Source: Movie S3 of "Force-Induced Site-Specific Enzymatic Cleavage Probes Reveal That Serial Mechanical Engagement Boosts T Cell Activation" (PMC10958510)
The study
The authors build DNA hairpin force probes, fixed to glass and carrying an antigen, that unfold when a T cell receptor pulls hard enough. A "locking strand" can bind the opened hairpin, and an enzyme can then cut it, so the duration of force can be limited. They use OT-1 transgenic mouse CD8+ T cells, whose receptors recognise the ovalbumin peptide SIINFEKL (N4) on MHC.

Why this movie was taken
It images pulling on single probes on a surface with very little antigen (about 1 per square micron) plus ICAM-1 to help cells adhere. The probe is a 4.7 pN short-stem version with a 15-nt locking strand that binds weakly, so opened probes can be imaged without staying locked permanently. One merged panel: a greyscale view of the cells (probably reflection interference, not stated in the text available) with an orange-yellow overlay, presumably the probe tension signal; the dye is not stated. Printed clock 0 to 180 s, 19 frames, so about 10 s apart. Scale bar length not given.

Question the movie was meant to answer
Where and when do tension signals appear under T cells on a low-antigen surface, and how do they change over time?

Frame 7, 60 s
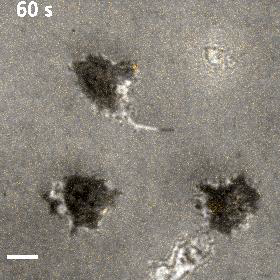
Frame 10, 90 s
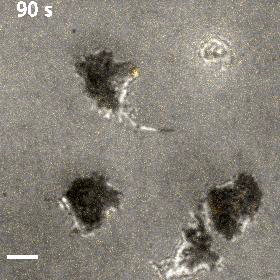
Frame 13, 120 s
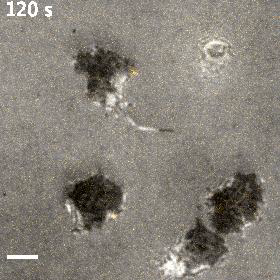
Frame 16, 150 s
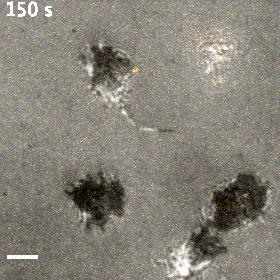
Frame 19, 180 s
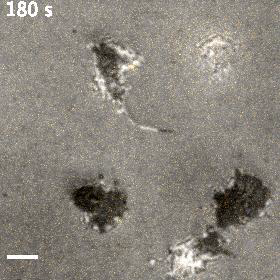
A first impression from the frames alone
The tip focus outlasts collapse of the surrounding adhesion, and the retracting membrane stays stretched to that site. Seen: the cell's close contact shrinks strongly from 120 to 180 s and the lobe lifts from the glass, yet the focus remains within about 1 µm (if the bar is 5 µm), and raised membrane strands still run to its neighbourhood at 170-180 s. Inference: the site acts as a mechanical anchor when nearby integrin contact has gone, so retraction may load a few receptor-antigen bonds. Retraction would then be a force source distinct from protrusion or inward actin flow. Alternatives are residual integrins bearing the load, a locked or damaged probe that stays lit without force, or several clustered probes.

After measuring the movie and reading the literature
Bright spot survives cell retraction but is mobile
In one T cell that peels off the glass, the bright "pulling" spot does stay lit, but it drifts during the movie instead of sitting fixed, and the probe's slow-closing lock alone could keep it lit, so the movie does not show an antigen bond anchoring the retreating cell.

The decisive tests cannot be run here: there is no lock-free or probe-free cell movie, and no force readout once a probe is locked. There is also only one retraction event, in one cell; Movie S2 shows that same cell.

What is seen. Between 120 and 180 s the cell's close contact falls from 60.4 to 19.8 square microns. The bright spot at its lobe is present in 19 of 19 frames, far above random background and in the separate tension panel of Movie S2. From 160 s it lies about 2 microns outside the remaining dark contact. That half of the observation holds.

The rest does not. The spot is no fixed site: it wanders smoothly over up to 1.23 microns while an immobile object stays within 0.08 micron. The brightest focus shifts in 3 of 3 cells that have one, the right-hand cell least securely. In cell-free Movie S1, 12 of 13 lasting spots stay in place. Nor do the strands meet at the spot: in the last two frames they meet about 2.3 microns beyond it, and at 170 s the lobe had moved outward.

Persistence is expected without force. The weak lock's half-time is 19.6 minutes at 37 C, so by inference about nine in ten opened probes stay lit for three minutes. Brightness does not rise as the cell withdraws.

What moves is untested. It may be label on or in the cell, as ruptured DNA tethers can be in other cells, or several fixed probes opened in turn, the authors' serial-engagement reading. I rate these equally. Measurements against simple carriage by the cell: the left focus travels as far as its cell overall, yet frame-to-frame steps do not correlate (r = -0.07), and the top focus does not follow its lobe tip. Measurement in favour of something special at the top spot: the left and right foci dim while it does not clearly do so until the last frame. That fits renewed pulling, several emitters, or the anchor idea.

The source paper already shows this spot. Figure S15 displays this cell and plots brightness to 180 s, with the peak shifting along the line scan. Figures S2, S11, S14 and 4 add no retraction data. The nearest published result is TCR force at the focal zone of migrating OT-1 cells on ICAM-1 (PMC8880789). What remains new is a single lock-prolonged spot outlasting contact, which cannot carry the anchor claim. The useful by-product is a caution limited to these three cells: their brightest foci shift position, and that needs explaining before they are read as fixed pulling sites.

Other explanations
1. Mechanical anchor loaded by retraction (first reader): about 10%. For: the spot remains at the lobe while contact goes, and lies beside a raised strand; it does not dim as the other two do. Against: it moves; strands extend about 2.3 um past it; brightness does not rise with retraction; the lock makes force unnecessary. 
2. Residual small integrin contact bearing the load: about 10%, untested (LFA-1 not imaged). 
3. A single fixed probe, locked or damaged: about 5%. For: half-time 19.6 min. Against: one fixed probe cannot travel 1.2 um. Fig. S11B shows single dyes on this surface switching off within 13-30 frames, frame interval unknown. 
4. Display, compression or drift artefact: about 5%. S3 colour is coarse-blocked, which weakens the left and right tracks, available only in S3; for the top focus the S2 panel gives the same track (r = 0.976 and 0.966), and drift is excluded.

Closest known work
Nearest: PMC8880789 (opened). Migrating OT-1 cells on ICAM-1 and N4 probes show TCR forces mostly at the focal zone, and it cites earlier work placing them at the back of migratory T cells. Same cells, antigen and 4.7 pN threshold; differs in dense real-time probes (about 1000 per um2). What is left as new: only one lock-prolonged focus outlasting contact loss, which the source paper already plots. 
PMC12354883 (opened): single-molecule TCR forces of CD4 T cells on lipid bilayers; force events are rare; no retraction in the passages read. 
PMC10147940 (opened): cells rupture DNA tethers and internalise the label (about 90% of delivered oligo); integrin probes, other cell types. It lists a keratocyte study (Zhao 2018) of trailing-edge integrin tension; title seen only, not found by a check. 
PMC12426984 (abstract opening only): single-molecule DNA origami TCR sensors at fluid membranes.

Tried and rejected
That foci ride rigidly on the cell: came out against. Left focus steps versus cell centroid steps r = -0.07; top focus versus lobe tip r = -0.14 and 0.18 in frames 1-16, with a tip detector that failed in frames 17-19 of S3. The r = 0.955 for the left cell is a shared trend and is not evidence alone. The right-cell centroid jumps when a neighbour merges into its mask (frames 12-18), so it was not used. Early speck tracking failed, checks errored; a check replaced them. Whole-frame phase correlation is dominated by moving cells. Two S1 thresholds found no spots; the third found 59-70 per frame, after thresholds were changed. Step counting not attempted: 8-bit display data, 10 s interval, no calibration.

